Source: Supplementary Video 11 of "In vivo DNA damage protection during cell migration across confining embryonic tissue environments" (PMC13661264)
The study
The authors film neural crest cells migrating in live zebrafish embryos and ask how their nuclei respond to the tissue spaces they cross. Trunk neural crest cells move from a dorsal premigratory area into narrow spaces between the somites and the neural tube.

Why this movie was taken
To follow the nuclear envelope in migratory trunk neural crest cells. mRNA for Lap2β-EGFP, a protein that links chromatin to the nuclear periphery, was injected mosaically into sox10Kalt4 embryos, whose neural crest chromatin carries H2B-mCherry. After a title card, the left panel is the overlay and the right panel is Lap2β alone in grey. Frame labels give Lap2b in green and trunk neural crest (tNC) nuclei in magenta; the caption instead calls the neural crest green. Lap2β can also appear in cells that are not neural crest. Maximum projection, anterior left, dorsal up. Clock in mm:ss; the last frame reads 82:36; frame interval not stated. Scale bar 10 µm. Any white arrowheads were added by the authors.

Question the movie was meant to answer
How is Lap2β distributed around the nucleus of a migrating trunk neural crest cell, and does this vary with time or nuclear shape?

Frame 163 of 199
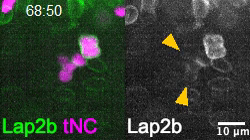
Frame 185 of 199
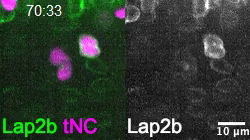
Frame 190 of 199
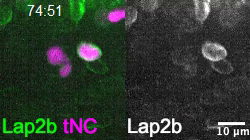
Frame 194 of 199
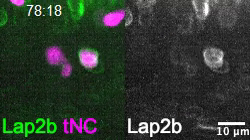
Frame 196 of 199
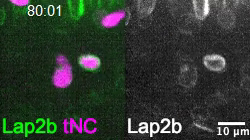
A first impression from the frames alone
The nucleus occupies two branches for about 11 minutes, then switches into the one that had been shrinking. Seen: both lobes are present at 68:50, and by 74:51–78:18 most chromatin is anterior-dorsal with a small ventral lobe on a thin bridge. By 80:01 the ventral lobe holds most of it, and by 82:36 the nucleus is one ventral teardrop. The reciprocal sizes and bridge suggest flow in one nucleus. Known: leukocyte nuclei can enter competing paths. Inference: the branch holding most of the nucleus does not decide the outcome, so cytoskeletal competition or a change in the surrounding gaps may override where the bulk sits. The nucleus may be sampling paths or simply following protrusions.

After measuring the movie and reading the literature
Forked nucleus backs out of its bigger branch
In a zebrafish embryo, the nucleus of one migrating neural crest cell spread into two branches for about 12 minutes, drained mostly into one, and then within about two and a half minutes moved into the other, smaller-looking branch; this reversal was seen once.

What could not be tested comes first. Lobe volumes need image stacks, and the cause needs membrane, cytoskeleton or centrosome labels; this projected movie has neither. Extended Data Fig. 4g,h, where the paper shows this experiment, was not available. The reversal is one event in one cell.

A migrating neural crest cell has to bring its nucleus through gaps narrower than the nucleus. Here one nucleus does not take a single gap. At 66-68 min it has a dorsal body and a small ventral lobe; an anterior-dorsal lobe then buds off, the old body drains, and a Y becomes two lobes joined by a bridge. Both branches stay occupied for about 12 min.

The ventral share of projected area falls from 0.46 at 70:33 to 0.24 at 77:26, then climbs to 0.51, 0.83 and 0.99 by 80:52; all 12 segmentation settings agree. Freeze frames are not extra time. The bridge, the budding from an existing nucleus and the single final Lap2b outline argue against two overlapping nuclei.

Several measurements go against simple flow between lobes. Projected H2B doubles when the fork resolves, the ventral loss exceeds the anterior-dorsal gain, and the fork is dim. It is therefore thin, deep or partly outside the stack. The next nucleus dims near the same spot.

Forked nuclei recur in 3 of 5 other movies, the reversal in none. In Video 7 the winning ventral arm began as 15% of a T-shaped nucleus but grew steadily. In Video 3 the larger part won, against any rule that bulk is irrelevant. A leading bud always starts small, so only the order, shrinking and then winning, is unusual.

A nucleus following competing cell processes fits the cytoplasmic bulges and processes in Videos 3, 7 and 10, but a gap opening or relaxation would look the same. Lower Lap2b over the anterior-dorsal lobe fits the authors' front depletion, or envelope crowding in the shrinking lobe.

The authors' arrowheads mark both lobes; the passages read describe no path choice. Neutrophil-like cells at forks commit late without nuclear position predicting the outcome, dendritic cells retract a losing branch, and zebrafish retinal cells reversibly deform nuclei and change direction. This is a new case of a known kind. Counting forks in the authors' membrane-plus-nucleus stacks would show how often a shrinking branch wins.

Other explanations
1. Two overlapping crest nuclei (about 4%). For: projection. Against: no second nucleus enters or leaves, a bridge persists, one nucleus results.
2. Depth rotation of a two-lobed nucleus as the main cause of the apparent size changes (about 15%). For: projected H2B doubles at resolution, the fork is dim, and the follower nucleus also dims (mean 146 to 90) on nearing the same place at 80:52-82:36. Against: lobe areas change oppositely and the AD lobe disappears. Not excluded without stacks.
3. Passive relaxation or a gap opening ventrally (about 35%, compatible with one nucleus reversing). For: fast change, 0.24 to 0.83 of projected area in 155 s. Against: nothing direct; the gap is not visible.
4. The neighbour crest nucleus pushes it (about 8%). For: it touches the dorsal body at 63-69 min and moves into that area at the end. Against: a clear space separates it from the fork at 70-78 min.
5. Segmentation, freeze-frame or gain artefact (under 3%): tested and rejected.

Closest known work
Nearest opened: PMC10150694: neutrophil-like cells at symmetric forks commit late, nuclear position does not predict the outcome, and a losing front can be reversed by optogenetic stimulation. Same: the bulk does not decide; reversal is possible. Differs: microchannels; in most events the nucleus stays behind the apex.
PMC7265309 (opened): dendritic cells enter both arms of Y-channels and retract a 'loser' tied to MTOC passage. Differs: leukocytes, protrusions rather than chromatin share.
PMC9208757 (opened): zebrafish retinal horizontal cells, Lap2b-labelled nuclei, reversible deformation and direction changes in crowded tissue. Closest in vivo; no nucleus in two branches in the passages read.
PMC12307229 (abstract only): leukocyte nucleus as probe of least resistance. PMC4893160 (abstract only): trunk crest leader cells. Renkawitz 2019 (Nature) could not be opened.
Left as new: one in vivo crest nucleus spread over two branches that leaves by the one that had been shrinking, in projection.

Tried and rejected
Freeze frames 163-183 taken for time: found and excluded. Segmentation dependence: reversal holds in 12 of 12 settings. Display gain: the neighbour changes in the opposite direction. Chromatin conservation as a test of intranuclear flow: failed, so flow is not claimed as shown. 'The smaller branch wins' as a rule: 2 of 3, with Video 3 against, so dropped. Reversal in other movies: 0 of 5. Video 3 watershed merges arms in several frames, so its areas are rough.

